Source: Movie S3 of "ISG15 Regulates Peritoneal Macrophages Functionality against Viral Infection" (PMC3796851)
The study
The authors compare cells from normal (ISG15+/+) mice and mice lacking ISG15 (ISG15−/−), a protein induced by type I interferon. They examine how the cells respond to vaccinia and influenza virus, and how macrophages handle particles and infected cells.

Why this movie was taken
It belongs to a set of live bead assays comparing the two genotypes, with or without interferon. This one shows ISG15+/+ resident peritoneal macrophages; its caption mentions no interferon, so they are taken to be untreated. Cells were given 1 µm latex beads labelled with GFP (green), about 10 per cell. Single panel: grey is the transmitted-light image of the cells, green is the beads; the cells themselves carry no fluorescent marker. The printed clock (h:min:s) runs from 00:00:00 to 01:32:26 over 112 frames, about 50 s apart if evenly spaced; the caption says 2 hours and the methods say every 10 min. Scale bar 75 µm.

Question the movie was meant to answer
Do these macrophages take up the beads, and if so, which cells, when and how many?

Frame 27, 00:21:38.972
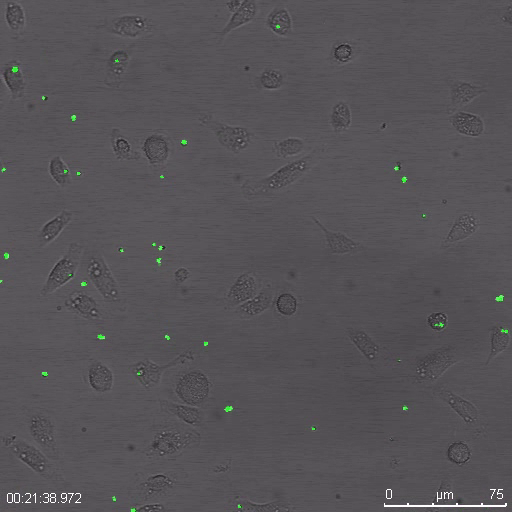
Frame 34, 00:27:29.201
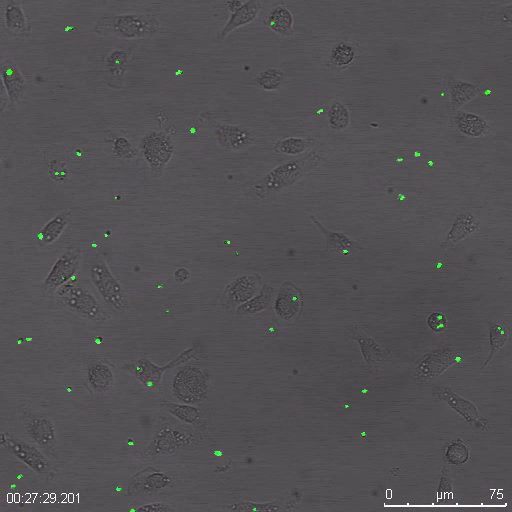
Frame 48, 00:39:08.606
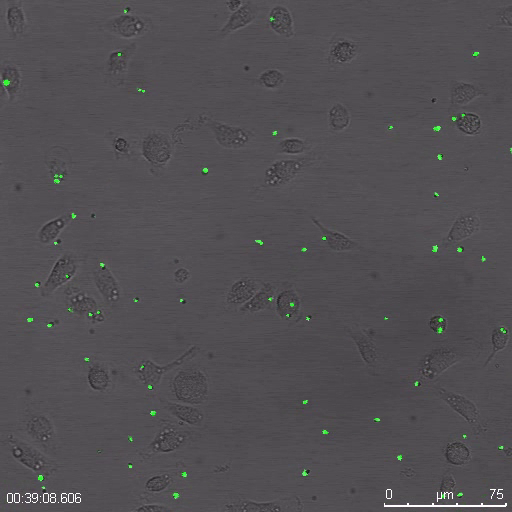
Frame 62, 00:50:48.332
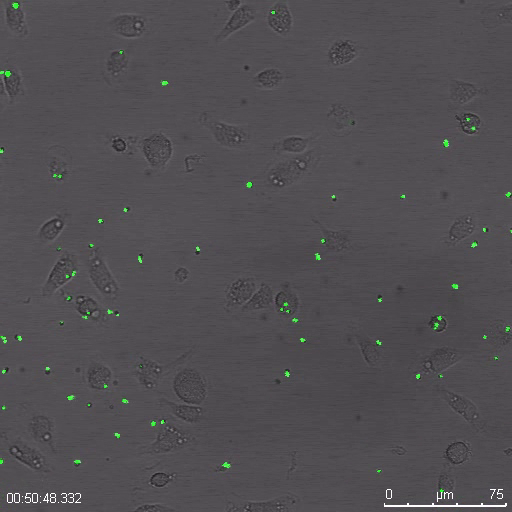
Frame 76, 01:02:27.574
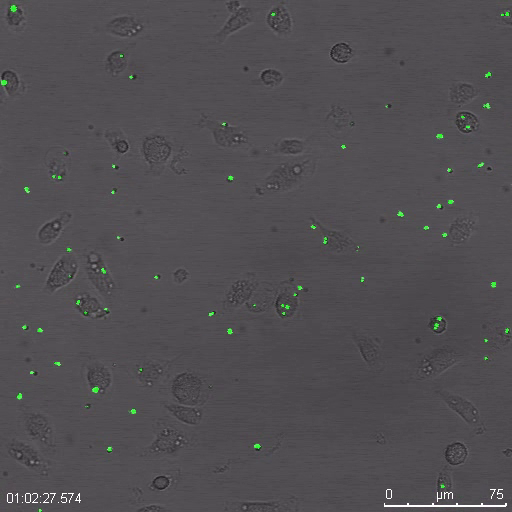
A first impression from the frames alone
Four macrophages abruptly lose their outline and leave pale granular remnants. Seen: at about 25, 40, 43 and 57 min each cell goes from a sharp outline to a faint granular residue within one to three frames, some inside a faint round membrane, and none recovers. Two carried beads and two did not. Inference: loss of membrane integrity, a lytic death that the bead assay was not designed to detect. Phototoxicity, handling stress or a regulated lytic route could all explain it. The notes record the same change in the knockout movie, so ISG15 need not be involved.

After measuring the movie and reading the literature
Four macrophages burst during a bead-eating assay
During a 92-minute bead-feeding movie, 4 of about 45 normal macrophages each turned within one 50-second frame into a pale ghost that never recovered, which looks like bursting although no dye tested it, and the passages and figures of the paper that were checked do not mention it.

No test of membrane permeability is possible in these movies: there is no dye, and no unlit or bead-free field. What follows rests on shape and timing.

In this movie normal mouse macrophages sit among fluorescent beads for 92 minutes. Four of about 45 abruptly stop looking like living cells. Each has a sharp outline in one frame and, 50 seconds later, is a flat granular patch, at 25, 40, 43 and 57.5 minutes (frames 31, 49, 53, 70). Local contrast falls by 28-60%, and the step is 1.5 to 3.6 times the 99th percentile of other changes in the same cell. The field does not drift. Round the top cell a thin, wider membrane balloons out and stays; two others show fainter versions; the far-right cell shows none. None recovers. Two held beads, one held none, and over the fourth a bead came and went. That fourth cell is the weakest case, because its neighbours also look hazy for about a frame.

This is the shape of necrotic rupture: refractility lost, membrane lifted, remnant left in place. Published pyroptotic macrophages look similar, but so do other necrotic cells, so mechanism and cause are untested. Stress of explanted, imaged cells is my first guess.

The same change is seen in 2 of 5 other movies opened: 13 of about 47 cells in the knockout and 5 of about 32 in knockout plus interferon, often with clear balloons. In normal plus interferon I find 0 of about 19, but that could be chance (p=0.31), so it neither clears the light nor shows protection. Pooled, knockout cells burst more often (18/79 against 4/64, p=0.009), yet the interferon pair alone does not differ (p=0.14). There is one field per condition, cells are not independent, counts were by eye and unblinded, and higher contrast in the knockout movies makes ghosts easier to see. I take the excess as a lead only.

The passages and figures checked (Figs 6, 8, S4) do not mention it. The paper reports death after virus infection, where knockout cells survive better, which runs against the lead. A study of human ISG15-deficient macrophages found more apoptosis/pyroptosis with normal phagocytosis, which runs with it.

Judgement: a real event of an ordinary kind. Its use is as a caution, since dead cells may have been counted among those that did not eat. Dye, LDH, unlit fields and replicates would decide.

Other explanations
1. Flattening, defocus or detachment (about 0.06): for, brief haze in neighbours at frame 70 and no ring in the far-right cell; against, permanence in 4 of 4, one-frame onset, ring in up to 3 of 4, remnants stay attached.
2. Gasdermin-driven pyroptosis (about 0.2 as cause): shape fits a check, but no trigger, marker or inhibitor; ballooning is not specific. Untested.
3. Necroptosis, ferroptosis or energy-loss necrosis (about 0.1): cannot be separated in transmitted light. Untested.
4. Bead-induced lysosomal damage (about 0.1): 2 of 4 held beads; top cell none; wedged cell uncertain. Untested without a bead-free field.
5. Apoptosis with secondary necrosis (about 0.05): no blebbing or fragmentation seen before rupture, only modest rounding.
6. Genotype effect on frequency: pooled 18/79 knockout against 4/64 normal, p=0.009; S3 against S4 p=0.030; but S5 against S6 p=0.14. One field per condition, cells not independent, preparations differ in density and contrast from frame 1, and higher contrast in S4/S6 makes ghosts easier to see. IFN effect not supported: S3 against S5 p=0.31, S4 against S6 p=0.28.

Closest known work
Nearest for the event: PMC6294780 (opened by keyword), live imaging of pyroptotic mouse macrophages; same: attached cells, loss of membrane integrity with balloon-like protrusions; differs: defined triggers and Sytox dye, no beads, no ISG15.
Nearest for the frequency: PMC9288839 (opened by keyword), ISG15-/- human iPSC macrophages with more apoptosis/pyroptosis, lower phospho-AKT and normal phagocytosis; same direction as the knockout excess here; differs: human cells, FLICA and expression assays largely after IFN or LPS.
PMC5659798 (opened by keyword): same group, mitochondrial defects in ISG15-/- mouse BMDM and less apoptosis after vaccinia, which points the other way; no lytic death of uninfected cells in the passages read.
PMC11567556 (opened by keyword): confocal light dose harms organoid cells; not macrophages.
PMC9754625 (abstract only): NINJ1 executes rupture in several death modes.
Left as new: only that such deaths occur, unreported, in these bead-assay fields, in 4 of about 45 normal cells.

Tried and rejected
Drift or whole-field focus loss, rejected. Automatic counting rejected: too many moving-cell hits, so lysed cells and denominators are by eye, by one observer who knew the genotype. Step timing failed for 3 of 13 S4 cells, (70,105), (178,393) and (118,438): the detector picked an earlier shape change, while strips show them intact first and ballooned later. Suspected events rejected for keeping an outline or changing slowly: S3 (463,230) and (116,60), S6 (61,355) and (318,262), S4 (452,320), a dark body inside a spread lamella. S8 and S10 hits were focus, brightness or movement. Claims withdrawn on re-check: that S5 rules out light, and that interferon protects; neither survives p=0.31. Bead load per cell was not measured; in S4 and S6 many dark round spots, possibly beads without green, sit in cells, so green alone may undercount there.

